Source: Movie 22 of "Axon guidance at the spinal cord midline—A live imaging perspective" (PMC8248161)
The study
The authors culture the intact spinal cord of the chicken embryo, dissected at stage HH22 about one day after in ovo electroporation, and film dI1 commissural axons as they navigate the floor plate, the intermediate target at the ventral midline.

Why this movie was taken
It is part of the high-magnification description of floor-plate cells and axons imaged together, with no gene knockdown. Magenta is membrane-bound (farnesylated) tdTomato under the Math1 enhancer, marking dI1 axons and growth cones; green is farnesylated EGFP under the Hoxa1 enhancer, marking floor-plate cells, here their basal feet. Single panel, rostral up. Spinning-disk microscopy; high-magnification stacks were generally taken every 5–15 min with a 40x objective and deconvolved. The printed clock runs from 140 to 240 min; at 240 min time stops and the movie steps through the z-stack. Scale bar 5 µm. White arrows and arrowheads were added by the authors.

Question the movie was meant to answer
How do a dI1 growth cone and the floor-plate basal feet behave, in shape and position relative to each other, in the period before the axon enters the floor plate?

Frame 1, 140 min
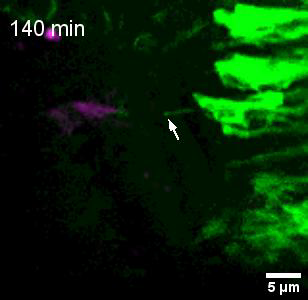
Commissural dI1 neurons, born in the dorsal spinal cord, send axons ventrally to the floor plate, their intermediate target. Other work shows that floor-plate cues such as netrin-1 and Shh attract these axons, and that contact through adhesion molecules such as axonal contactin-2 and floor-plate NrCAM helps them enter. They then cross and turn rostrally. Floor-plate cells are elongated glia-like cells whose apical ends line the central canal and whose basal feet reach the ventral surface, where the axons cross. Because both partners carry membrane-bound reporters, the movie can test whether the feet wait passively or reach out too.

At 140 min the growth cone is still outside the floor plate: Math1-driven tdTomato shows a tapered body pointing medially, about 11 µm short of the nearest labelled foot. The Hoxa1-labelled feet are broad and flattened, with ragged, pointed lateral edges. One foot appears to extend a filopodium-like process, roughly 4 µm long (arrow), toward the growth cone. Faint EGFP also lies at the growth cone's tip, possibly a distal piece of floor-plate membrane, but the stretch between is unlabelled or too dim to detect. Contact is therefore not established, and one frame cannot show whether the process is growing or retracting.

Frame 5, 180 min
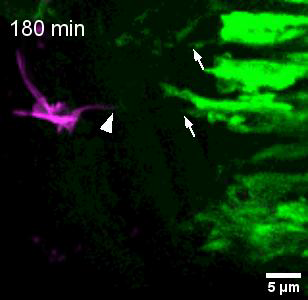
The floor-plate feet are actively remodelling while the growth cone probes from outside, so neither partner is passive. The foot nearest the axon draws its broad edge out into a slender, tapered projection that advances about 5 µm laterally, fastest around 150-160 min. A separate EGFP spot ahead of it at 150 min was probably the tip of a process too thin to detect. The thin process marked at 140 min had meanwhile shortened and faded, while a faint one appeared near the more rostral feet.

The growth cone does not advance. Its body retreats about 5 µm and turns from a compact taper into a spiky, branched form. By 170 min it has sent a filopodium roughly 9 µm medially (arrowhead), which has partly withdrawn by 180 min. Another long process now points rostrally; it may be new, or the trailing lateral process of 170 min swung round. The filopodium's reversal suggests actin-driven sampling before commitment. No contact is resolved, so it remains a guess whether diffusible cues or undetected fine contacts coordinate the two sides.

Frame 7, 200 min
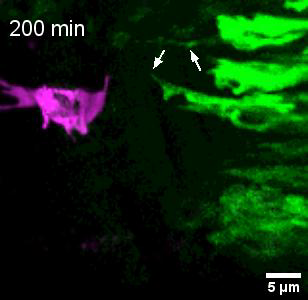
The growth cone shifts from long-range probing to spreading and moving toward the floor plate. Its medial filopodium first regrows about 7 µm by 190 min, so the withdrawal at 180 min was only a pause. The tip comes within roughly 2-3 µm of labelled foot processes, but no join is resolved. By 200 min that filopodium is no longer visible. The long rostral process of 180 min has probably swung back laterally to trail behind, while a shorter, thicker rostral one formed by 190 min and is gone by 200 min. The growth cone is now a broad, perforated sheet with short spikes, and its leading edge has advanced about 4 µm along the filopodium's former path. Probably branched actin filled in membrane behind the filopodium's base while its distal part retracted. A brief adhesion may have triggered the change, but spontaneous cycling would look similar.

The nearest foot keeps its slender projection and adds a fine, rostrally angled tip (about 2 µm) by 190 min. A thin process reaches laterally near the rostral feet at 200 min. About 6 µm still separates growth cone and nearest foot.

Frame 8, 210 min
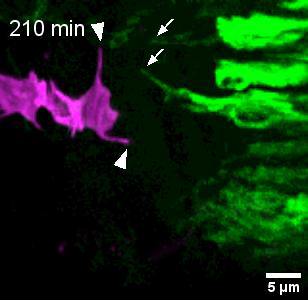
The growth cone pairs its forward spread with renewed sampling on two sides, while the nearest floor-plate foot reshapes its process toward the region it is probing. The growth cone's front fans out and its edge advances about 2 µm medially, past a narrowed waist. From its rostral corner, the short spike of 200 min has lengthened to a filopodium of roughly 5 µm, and a new one of about 4 µm points medially from its caudal corner (arrowheads). Probably actin bundles lengthen at the corners while branched actin pushes the sheet between them. Membrane has also filled the forked region behind, although a following axon could contribute.

The nearest foot's fine process now measures about 5 µm, angled rostrolaterally (arrow), but its tip has advanced only about 2 µm. The rest of the gain comes from its thicker end thinning and drawing back, so membrane was probably reshaped as much as added. The faint rostral process persists, but its growth is uncertain. About 5-6 µm still separates this foot from the growth cone, so elongation on both sides has not required any visible contact between them.

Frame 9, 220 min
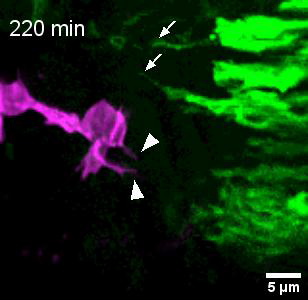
The growth cone redirects its exploration caudally and medially, shifting its probing away from the rostrolaterally angled foot process instead of meeting it. Its 5 µm rostral filopodium is gone, leaving a rounded sheet edge. A new spiky lobe reaches about 5 µm caudally, and two filopodia now point medially (arrowheads), while the front edge gains only about 1 µm. Probably actin assembly is collapsing on one side and rising on the other, a steering-like shift that may still reverse. Behind the front, the broad forked region has narrowed to a stalk roughly 2 µm wide, which resembles growth-cone membrane consolidating into axon shaft.

The nearest foot's fine tip keeps its reach but dims, as thicker membrane moves about 2 µm into its base. The rostral process becomes clearer without lengthening, so it may have thickened or come into focus. About 5 µm still separates the growth cone's sheet from the foot's dim tip, and the diverging directions weaken the idea that they are targeting each other.

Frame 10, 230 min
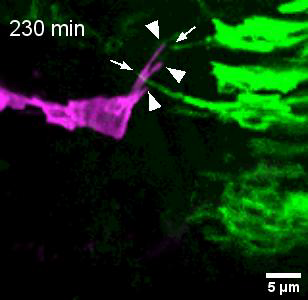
The growth cone reverses its caudal turn and meets the floor-plate processes it had been probing away from. Its caudal lobe and both medial filopodia withdraw within 10 min, leaving a smooth-edged wedge, while its rostromedial corner sends out a filopodial cluster (arrowheads). The longest filopodium reaches about 8-9 µm, so it grew at nearly 1 µm/min or faster, probably by actin-bundle assembly.

The nearest foot's process was already in place. Its tip barely moves, but its EGFP-labelled shaft becomes clearer over about 2-3 µm as the filopodia cross it, consistent with added membrane or a focus change. The two membranes overlap for the first time, although a projection could superimpose different depths. The more rostral process ends about 2-3 µm farther back, and the longest filopodium's tip lies about 1 µm from it.

The earlier inference from diverging directions was premature. Adhesion at the crossing might stabilise these filopodia, but what triggered the reversal is unknown.

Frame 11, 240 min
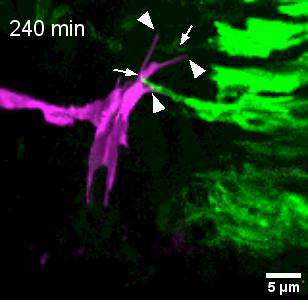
The growth cone now builds on its meeting with the nearest foot. Its thin filopodial base has thickened into an arm about 2 µm wide that reaches the crossing point, and a short third filopodium overlaps the foot process in projection just medial to it. The overlap has persisted for 10 min within about 1 µm of the same place, which favours adhesion over chance superposition, but a projection cannot show which of these membranes lie at the same depth. Probably branched actin and membrane followed the filopodia once they were anchored, perhaps through contactin-2 and NrCAM.

The foot process holds its reach, while its EGFP-labelled membrane brightens beside the contact and its base broadens. Beyond the crossing, two filopodia diverge: one points rostrally, and the other reaches medially to within about 2 µm of the fading rostral process.

The growth cone is not yet committed: it also extends two caudal prongs nearly 10 µm past its former corner, spreading along the floor-plate border without its main body advancing medially. The caudal withdrawal at 230 min was therefore temporary.

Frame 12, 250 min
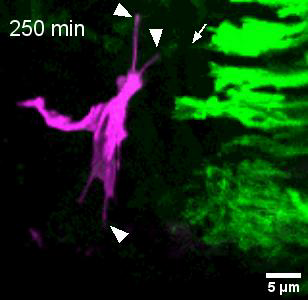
The contact has come apart: the floor-plate foot and the growth cone pull back from each other within 10 min. The foot loses its slender EGFP-labelled process, about 5 µm or more, and now ends in a blunt edge about 3 µm wide that lies 1-2 µm farther lateral than the process's old thick base. Part of the process's membrane was probably reabsorbed there. The growth cone's arm shrinks back about 3 µm into a rounded club, its medial filopodium shortens and its third filopodium vanishes, leaving a gap of roughly 5-6 µm.

The adhesion inferred at 240 min was therefore transient at best. Contact-triggered withdrawal or independent retraction could each explain the separation; a focal shift alone would not easily explain the foot's new shape.

The growth cone meanwhile stretches along the floor-plate border. Its rostral filopodium reaches about 8 µm, and a caudal prong gains about 2 µm as membrane fills its base (arrowheads), so it is still sampling both directions rather than entering.

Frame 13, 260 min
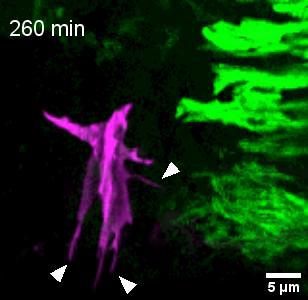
The growth cone swings its growth caudally, withdrawing from where it met the foot and spreading along the floor-plate border. Its roughly 8 µm rostral filopodium disappears and the club beneath shrinks back about 5 µm to a short hook, while the caudal prongs lengthen by about 8-9 µm (arrowheads), nearly 1 µm/min. A dim, probably thin sheet of membrane now fills between their bases. Actin assembly and membrane supply have probably shifted to the caudal side, with the withdrawn rostral membrane perhaps recycled there.

Medial probing continues from a new site: two processes, each about 4-5 µm long, now leave the growth cone's medial flank caudal to the former contact. The finer one points toward the dimmer caudal feet, about 5 µm short of them.

The nearest foot stays blunt and holds its position, so the growth cone's shift is not tissue drift. With neither partner rebuilding the earlier contact, that meeting did not commit the axon to entry. Earlier reversals suggest this caudal bias may also be temporary.

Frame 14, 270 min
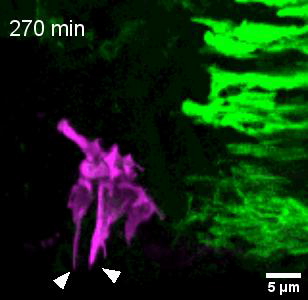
The growth cone stops lengthening caudally, gathers its body behind the prongs and sends membrane medially toward the caudal feet. Its rostral hook withdraws about 6 µm into a compact, lumpy core, probably through actomyosin contraction and membrane recycling. The lateral prong gains only about 1 µm, while the central ones shorten by about 2-3 µm, with one thickening. The caudal surge has therefore stalled, but the body has followed it.

The sheet's medial flank has become a lobe reaching about 3-4 µm farther medially. Its filopodium, either swung caudally or newly formed, ends within about 2 µm of the caudal feet's fine, dim EGFP-labelled fringe. A trace of EGFP at its tip hints at contact but is too weak to establish it. The lateral stalk now ends bluntly, about 3 µm closer to the body; it may have retracted or left the imaged depth.

The nearest foot rounds up and withdraws about 1 µm, while a foot farther rostral extends a fine lateral process. The feet are thus remodelling individually, without a common response to the growth cone.

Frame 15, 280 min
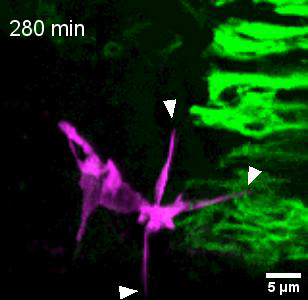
The growth cone has moved its main exploratory centre to the floor-plate border, and a filopodium now reaches among the caudal feet. The former medial lobe has become a compact, tdTomato-rich hub, about 4 µm farther medially, linked by a thin sheet to the shrinking old core. The central caudal prongs are gone and the lateral one is about 4 µm shorter, so the caudal bias was indeed temporary. Membrane and actin were probably redirected into the hub.

Three filopodia, each about 10 µm long, radiate from the hub rostrally, caudally and medially (arrowheads). The medial one overlaps the caudal feet's EGFP-labelled meshwork along most of its length; its tip lies about 13 µm beyond the previous medial tip. Contact is likely but depth is unchecked, and whether adhesion pulled the hub medially is a guess.

The nearest foot thins and withdraws about 1 µm, while the foot rostral to it that had a fine lateral process loses it. The rostral filopodium stops roughly 3 µm short of the nearest foot, so the advance comes mainly from the axon.

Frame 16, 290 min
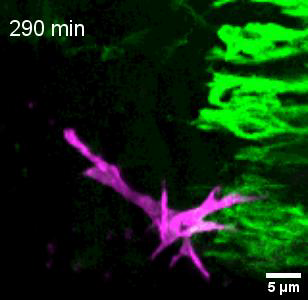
The growth cone commits more of its body to the caudal feet, thickening its medial filopodium into an arm and consolidating axon shaft behind it. The hub moves about 4 µm medially, and the arm, about 2 µm wide, follows the filopodium's earlier path; its fine tip gains only about 2 µm. Bulk advance has thus overtaken tip extension, probably because adhesion along the filopodium let actin, then microtubules, fill it. A second medial prong overlaps bright EGFP-labelled membrane, strengthening the case for contact, though depth is unchecked.

Probing elsewhere declines: the rostral filopodium's tip withdraws about 8 µm, the long caudal one is replaced by shorter, partly forked processes, and the lateral prong shrinks to a stub. The old core and sheet narrow to a stalk about 2 µm wide.

The caudal feet's lateral fringe recedes about 2-3 µm beside the growth cone, perhaps withdrawn or pushed aside. The nearest foot, not in contact, withdraws another 1 µm or so. Entry now looks under way, although earlier contact reversed.

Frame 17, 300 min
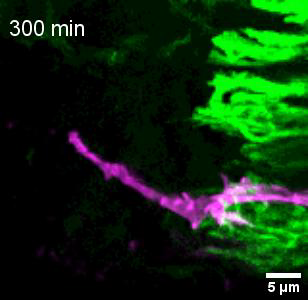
The growth cone enters the floor plate, replacing broad sampling with one dominant medial process. Its tdTomato-labelled arm advances about 6 µm or more in 10 min and runs beyond the imaged field, so its tip and full speed are unknown. Behind it, the main membrane mass shifts about 5 µm medially. The rostral filopodium and long caudal processes are gone, leaving stubs, while the stalk narrows towards axon shaft. Microtubules have probably invaded the arm as actin protrusions elsewhere collapsed.

EGFP-labelled caudal-foot membrane now overlaps the growth cone strongly at the entry site, but only weakly along the arm further in. The second medial prong gains about 2 µm, and short rostral spikes appear there. This favours local adhesion, perhaps with foot membrane wrapping the axon, although depth is unchecked.

The nearest foot holds its position, while a foot at the rostral limit of the imaged field, seen only in part, withdraws about 5 µm without visible contact. The complete foot between them keeps its reach. Entry therefore needs no coordinated movement of all the feet.

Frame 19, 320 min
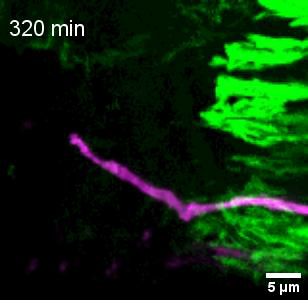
The growth cone leaves its entry site and moves on into the floor plate, leaving a smooth axon shaft behind. By 310 min its tdTomato-labelled arm swells to about 2 µm wide inside the border, while a small EGFP-rimmed gap opens at the entry site and a fine filopodium trails back laterally. By 320 min the second prong, short spikes and trailing filopodium are gone, and the arm is a shaft about 1-1.5 µm wide, narrower at entry. The swelling was probably growth-cone membrane passing medially, with microtubule bundling then consolidating the shaft; the growth cone itself is beyond the imaged field.

The axon keeps its bend at the border, a trace of the caudal detour. EGFP overlap now extends several micrometres further along the shaft than at 300 min, consistent with close contact with the caudal feet, though depth is unchecked. About 6 µm farther caudally, a dim tdTomato band becomes clear among the same feet, probably a second dI1 axon, so these feet may serve more than one crossing axon. The nearest foot, untouched, withdraws only about 1 µm.

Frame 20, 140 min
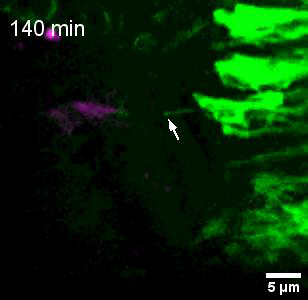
The axon has not withdrawn from the floor plate: the movie has restarted, and its clock is back at 140 min. The frame again shows the tapered growth cone outside the floor plate and the thin foot process (arrow) described at the start, so it adds no new event.

Comparing start and end does show the net result. The growth cone began roughly level with the nearest foot, about 11 µm from it, yet the axon finally entered about 13-14 µm caudal to that foot's tip, among the dimmer caudal feet, which were already labelled at 140 min. The nearest foot's lateral tip ends within about 1-2 µm of its starting lateral position, despite extending and losing a long process in between. Foot remodelling was thus largely reversible, while the axon made most of the lasting advance. Early pointing and contact did not predict the entry site; later adhesion among the caudal feet may have done more to set it, although another probable dI1 axon close by there offers an alternative guide.

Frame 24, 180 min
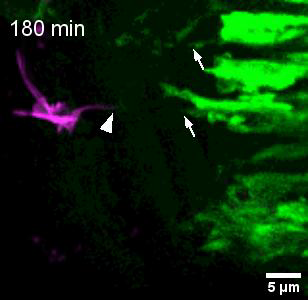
The movie is replaying this interval, so it adds no new event, but the order of changes shows that floor-plate feet can remodel before a growth cone visibly reaches them. The nearest foot makes most of its roughly 5 µm lateral projection by 160 min, while the growth cone is still a compact, withdrawing taper; the medial filopodium appears only by 170 min and its tip stays about 5-7 µm away. Visible touch therefore cannot have prompted the projection, although a diffusible signal or undetected contact could. Another recording from this study, with only feet labelled, also shows lateral feet extending and losing processes several micrometres long within 10-20 min, which fits intrinsic activity.

As that foot lengthens, its broad caudal part thins into bead-like EGFP-labelled patches, so membrane was probably redistributed within the cell. The next foot rostrally opens a membrane-rimmed gap and bears a lateral spike of about 2 µm at 180 min, although no labelled axon lies beside it.

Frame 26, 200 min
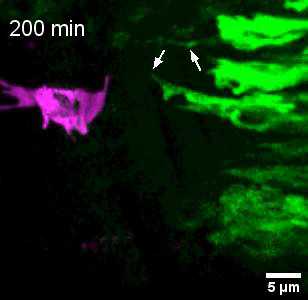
The movie is still replaying, so this adds no new event, but it shows that the growth cone's first close approach was a side-by-side pass. By 190 min its medial filopodium runs about 2 µm caudal to the nearest foot's slender projection and ends about 2 µm medial to that foot's fine tip. By 200 min it is no longer visible, while the foot's fine tip stays put and its thicker end splays caudally. Actin-driven exploration may therefore cycle independently in each cell, although an undetected touch could explain both changes.

Within the same foot, the bead-like EGFP patches join into a membrane-rimmed loop about 5 µm long. Its dark centre may hold an unlabelled axon or cell, a guess this labelling cannot test.

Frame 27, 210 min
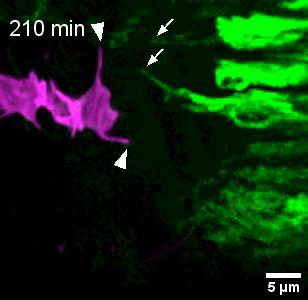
The movie is still replaying, so this is no new event, but the interval shows how unevenly the floor-plate foot makes its process. Its EGFP-labelled tip advances only about 1.5-2 µm, while the thicker end behind thins and draws back. Probably membrane is being reshaped locally as an actin-supported tip extends.

The growth cone's advance combines extension with consolidation: the perforation nearest its front closes into a tdTomato-rich waist, while a thinner sheet spreads ahead. Its rostral filopodium continues back into that sheet as a faint rib, consistent with a rooted actin bundle.

Meanwhile the caudal feet put out a dim fringe about 3 µm farther laterally, well beyond the growth cone's visible reach. A faint tdTomato streak lies beside it, possibly another axon, so local contact there cannot be excluded.

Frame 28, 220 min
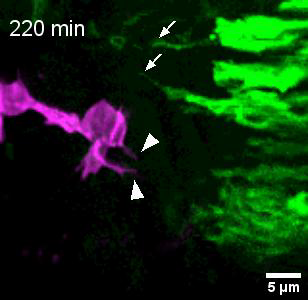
The movie is still replaying, so this is no new event, but the interval shows the growth cone turning by shifting its whole front caudally, not just by swapping filopodia. As the rostral filopodium withdraws, the sheet's rostral shoulder also drops about 2-3 µm caudally. The two medial filopodia end about 2.5 and 4.5 µm caudal to the single earlier tip, yet only about 1 µm farther medially. One may be the earlier filopodium swung caudally. A narrow tdTomato-rich band, about 1 µm wide, borders the sheet's medial edge; it is probably a fold or ruffle where membrane doubles up, suggesting local protrusion that is not yet becoming advance.

The nearest foot keeps its tip in place as the process dims. Meanwhile a slim caudal foot becomes clearer about 3 µm farther laterally, more than 10 µm from the filopodia. Contact with this growth cone is therefore an unlikely trigger, although a focus change could contribute.

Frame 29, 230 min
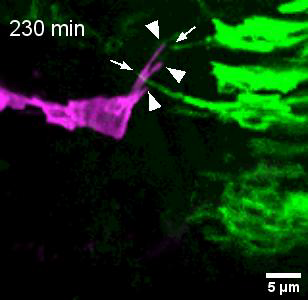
The movie is still replaying, so this is no new event, but the interval shows membrane moving within both cells at the meeting point. As the growth cone's two longer filopodia reach the nearest foot's process, they share a stem about 3 µm long to the crossing and diverge roughly 1 µm beyond it. Their actin bundles may have separated there after touching the foot, though two filopodia that merely run side by side would look alike.

The foot's process evens out: its thick end narrows while its fine distal part gains EGFP signal. That favours membrane flowing toward the tip over a simple focus change.

The rostral process, by contrast, withdraws about 3 µm, and the longest filopodium ends in the space it vacated. The 10-min step cannot show which moved first.

The growth cone's front advances less than 1 µm, while the stalk just behind widens to about 4 µm, perhaps taking up membrane from the lost caudal lobe. The shaft consolidation inferred at 220 min was therefore partly reversible.

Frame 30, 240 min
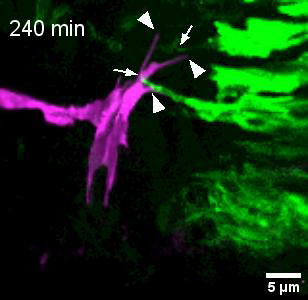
The movie is still replaying, so this is no new event, but the interval shows the growth cone turning from a wedge into a structure stretched along the floor-plate border, with contact likely at one end and free exploration at the other. The wedge's lateral part narrows into stalk as the rostral arm and caudal prongs grow, so existing membrane was probably redistributed, perhaps with some added by exocytosis. The prongs arise lateral to the former caudal corner, which makes only a short spike. They are touching no labelled foot, so their growth, about 1 µm/min, needs no visible contact. A dark seam separates two tdTomato-rich strands, probably folds or bundles, although a second axon is possible.

The third filopodium was already present at 230 min, just short of the foot's process; it gains at least 1 µm and now overlaps it in projection, beside a stretch where EGFP brightens. Whether they touch there depends on depth. Beyond the crossing, the medial filopodium gains about 4 µm while the rostral one mainly swings laterally. The foot's base broadens toward a faint parallel strand, which dims by about half but stays separate at its lateral end, so the two join at most near the base.

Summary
Commissural dI1 growth cones explore the floor-plate border through cycles of protrusion and withdrawal while the feet remodel independently. At 140 min the Math1-labelled growth cone lies about 11 µm from the nearest Hoxa1-labelled foot, which has a thin process. By 180 min this foot has projected about 5 µm laterally, while the growth cone has drawn back and sampled with filopodia. The growth cone then spreads, turns caudally and reverses; at 230-240 min it overlaps the foot's process. Both withdraw by 250 min, so that meeting did not secure entry. The growth cone shifts caudally, and by 280 min a compact hub sends a filopodium about 10 µm long, mostly overlapping the dimmer caudal feet. That filopodium thickens into an arm by 290 min, the arm dominates at 300 min, and by 320 min axon shaft spans the border. Actin-driven sampling, followed by adhesion and microtubule invasion, probably explains this sequence, but neither cytoskeleton nor adhesion molecules were labelled.

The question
The movie answers this well for one growth cone. Before entry, both partners change shape: the foot extends a process by 180 min, before any visible contact, and the growth cone alternates between filopodia, sheets and prongs. At 240 min the z-steps, 1.5 µm apart, place the growth cone's arm mainly at 34.5-37.5 µm and the foot process at 37.5-39 µm. The two abut in the 37.5 µm step, and the foot's tip passes under the arm at 39 µm, so contact at the arm's side is very likely, though not proven at this axial spacing. The third filopodium and the two beyond the crossing lie mainly at 34.5-36 µm, so their overlap with the foot is largely projection. The partners separate by 250 min. The growth cone relocates caudally, overlaps other feet at 280 min and enters at about 300 min; no z-steps are shown for that later overlap. Whether the feet guide the axon cannot be judged from one growth cone without perturbation.

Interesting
1. The nearest foot and growth cone both withdraw between 240 and 250 min, after a contact that the z-steps support. This could be contact-triggered repulsion or coincidence. Confidence is high for the withdrawal, low for the cause. Imaging every 30 s, with calcium or RhoA reporters and many contacts compared with non-contacting feet, would test it.

2. The caudal feet lose their coarse patches and look more finely looped by 230-240 min, before this growth cone arrives. The shift is modest, and a change of depth could contribute. They were not clearly axon-free: a faint tdTomato streak, probably another dI1 axon, lies beside them from about 210 min and runs among them by 300-320 min. Floor-plate basal processes are known to branch into pillars that form narrow corridors for axons (PMC7775108), so the loops may be corridor walls, and the second axon may help to mark the route. Confidence is low to moderate for the change, low for its meaning. Labelling all axons and following the feet in 3D would help.

3. A filopodium among the caudal feet at 280 min precedes bulk advance along the same path, whereas similar thickening at 240 min reversed. Stable adhesion may select the entry route; in chick, entry requires contactin-2 and NrCAM (PMC7946425). Confidence is moderate for the sequence, low for adhesion. Live actin and microtubule markers with contactin-2 or NrCAM knockdown could test this.

